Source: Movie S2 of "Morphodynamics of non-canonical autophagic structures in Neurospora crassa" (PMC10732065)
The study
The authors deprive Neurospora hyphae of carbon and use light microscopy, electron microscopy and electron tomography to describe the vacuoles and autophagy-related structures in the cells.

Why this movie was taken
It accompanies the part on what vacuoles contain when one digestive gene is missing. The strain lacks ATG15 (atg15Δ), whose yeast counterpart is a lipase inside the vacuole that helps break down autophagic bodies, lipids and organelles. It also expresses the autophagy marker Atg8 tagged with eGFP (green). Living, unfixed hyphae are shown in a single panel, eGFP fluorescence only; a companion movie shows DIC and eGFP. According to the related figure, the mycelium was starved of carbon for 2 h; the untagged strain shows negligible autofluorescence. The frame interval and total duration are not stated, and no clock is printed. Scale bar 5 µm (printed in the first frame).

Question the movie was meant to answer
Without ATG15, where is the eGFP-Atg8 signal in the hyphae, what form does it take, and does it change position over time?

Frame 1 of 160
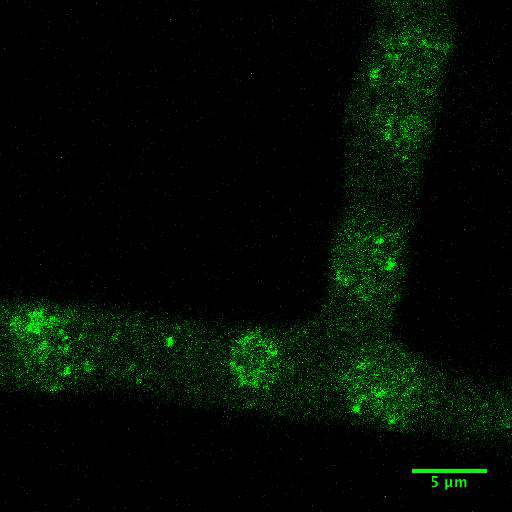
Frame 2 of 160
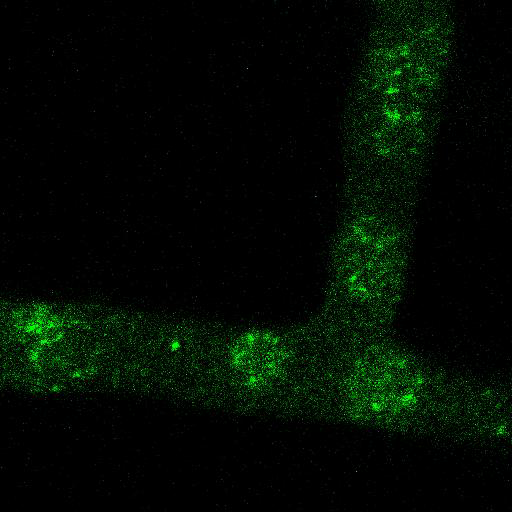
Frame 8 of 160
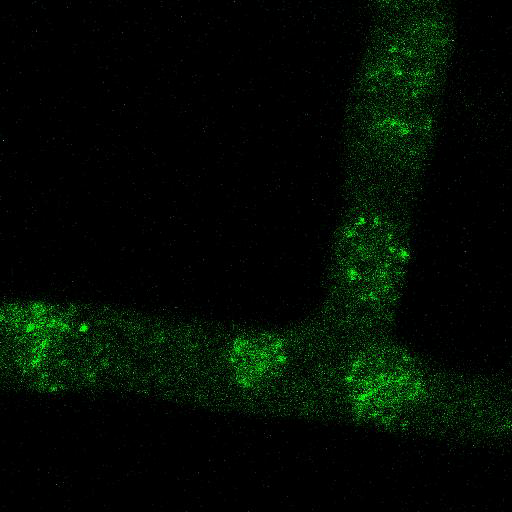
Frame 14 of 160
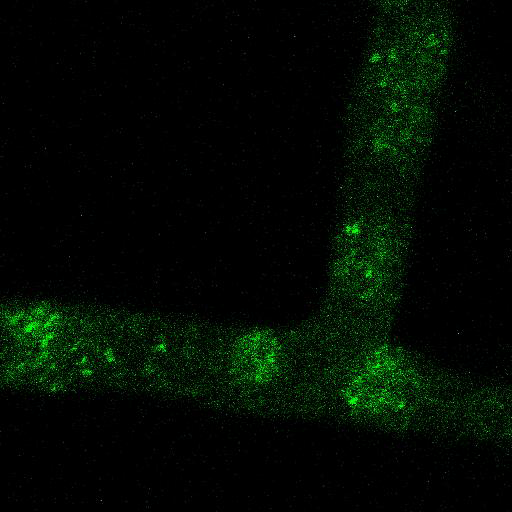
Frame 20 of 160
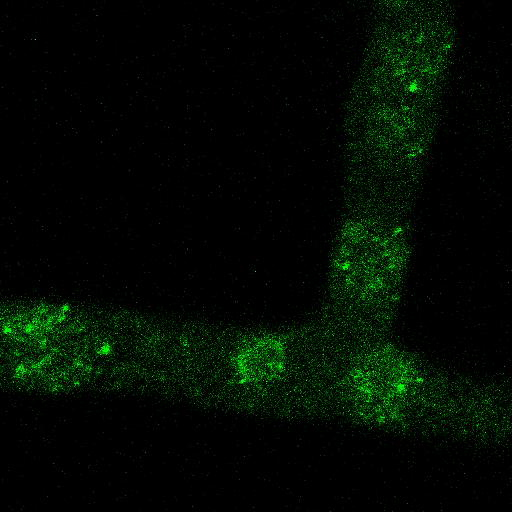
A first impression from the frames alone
The far patch keeps an elongated Atg8 clump in place while nearby vacuoles reshuffle. Seen: an oblique or compact bright clump recurs on the same side of this patch throughout (for example frames 1, 19, 39, 52, 57, 100, 119, 160), loosening at times (74), while grains in the other vacuoles take a new arrangement in each frame. Inference: Atg8 structures here are held together. They could be autophagic bodies aggregated or jammed in a small, crowded vacuole, structures trapped where two vacuoles touch, or a cluster of phagophores and autophagosomes in the cytoplasm. The first would suggest that loss of ATG15 can bring some vacuoles to a jammed state. The patch has no clear round outline, so its compartment identity is open.

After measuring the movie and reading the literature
One Atg8 clump stays while neighbouring vacuoles reshuffle
In one starved fungal thread lacking the ATG15 gene, bright autophagy-marked particles tumble into a new arrangement almost every frame inside five of five round vacuoles, but in one region without a clear outline a clump about 2 micrometres long stays nearly in place for the whole recording; what holds it is unknown.

What cannot be tested comes first: there is no membrane marker, z-stack, second hypha or ATG15+ movie. The compartment, the cause and any role of ATG15 therefore stay open. What is seen is one clump in one hypha.

The hypha has five measurable round, Atg8-rich vacuoles and a bright region at its left end without a clear outline. The first reader noticed that this region keeps a clump in place. The pixels confirm it. In five of five vacuoles the grain pattern is almost wholly new in each frame (correlation 0.08-0.10) and averages to a flat disc; at the clump the value is 0.80 between consecutive frames, 0.65 after 20 and 0.27 after 120. In a held-out test, pixels bright in the first 40 frames stayed above the rest of their region in every later frame at the clump, but in only 35-65% of frames in the vacuoles. The contrast has limits. The clump changes shape slowly; the lower half of the region also persists for part of the movie; and 3-9 of 158 frame pairs per vacuole do look alike. By eye, the paper's 0 and 5 s images match frames 83 and 91, so the movie lasts about 100 s.

The DIC movie of the same field is a second channel. Texture inside round vacuoles loses its memory within a frame (0.01-0.12), while cytoplasm keeps it (0.42-0.58), as does the clump (0.67). DIC shows two smooth areas and an irregular line, not one vacuole. My preferred reading, at about even odds, is slow cytoplasm-like material between or over vacuoles, carrying Atg8 structures. Against it, fast grains flank the clump and DIC in the lower half is closer to vacuoles, so vacuolar lumen probably shares the projected area. A jammed lumen would also look slow in DIC, and irregular vacuoles exist. Jammed or tethered bodies, or several small GFP-filled vacuoles, remain real rivals.

The source paper says that fragments move by Brownian motion and are 'sometimes tethered as if on membrane strings'. Fig. 6d shows this clump in both images without comment. Aspergillus lacking the same gene has Atg8 puncta in cytoplasm and bodies in vacuoles together, in fixed cells. Grain clusters also occur in the cytoplasm of an ATG15+ replete hypha, so a clump need not depend on the mutation.

The observation is real and now measured. The proposal that loss of ATG15 jams some vacuoles is undecided, and none of the five identifiable vacuoles supports it.

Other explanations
(1) Autophagic bodies aggregated, tethered or jammed in a vacuole or on its membrane (about 30%). For: atg15 deletion loads vacuoles with bodies (Fig. 6a,b); the authors mention tethering; mobile grains flank the clump; irregular, elongated vacuoles exist (Fig. S1d), so lack of a round outline does not rule a vacuole out. Against: 0 of 5 outlined vacuoles shows it, including a small one about 3.4 um wide; no outline encloses the clump. 
(2) Small vacuoles with soluble or unresolved GFP, static because small (about 15%). For: starved ATG15+ hyphae are packed with small GFP-filled vacuoles (Figs 7b,f, 8d, S1d); low fast fluctuation in the ridge fits. Against: the ridge is brighter than the large vacuoles and partly of punctum size. 
(3) Prevacuolar or endosomal organelle (below 5%): 1-3 um and irregular, but described near growing tips. 
(4) Non-Atg8 fluorescence or artefact (below 3%): negligible autofluorescence is the paper's statement; drift is sub-pixel; the same frames show non-persistence elsewhere.

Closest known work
Nearest: PMC10732065 (source, opened). Same hypha; reports Brownian motion and occasional tethering of intravacuolar fragments. Left as new: a measured contrast between one slow clump and five freely mixing vacuoles, and that its DIC texture behaves like cytoplasm. 
PMC11335778 (Aspergillus oryzae, opened): with atg15 deleted, PAS-like Atg8 puncta in cytoplasm and autophagic bodies in vacuoles coexist under starvation; fixed cells, no mobility. 
PMC9700044 (yeast atg15 bodies; keyword passages only): accumulation of bodies; no account of clustering in living vacuoles in those passages. 
PMC10453639 (yeast Atg15; keyword passages only): nothing on body motion found. 
PMC5617969 (yeast assays review; passages): counting of bodies. 
PMC10124863 (Neurospora prevacuolar compartments; passages): irregular 1-3 um organelles near tips; no Atg8 or atg15 in the passages read.

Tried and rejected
Freely tumbling bodies in a small vacuole with a persistent outline: not favoured for the ridge core (fast variance/mean 2.5 against 6.9-8.6), though many unresolved bodies or soluble GFP would also lower it. Broad brightness gradient: rejected by high-pass filtering. Choosing the mask from the same frames: replaced by a held-out test, which agrees. Drift, repeated frames, saturation: rejected. Tracking the two parts of the clump failed, both trackers merging; no diffusion value is given. Fig. 6d could only be matched by eye.

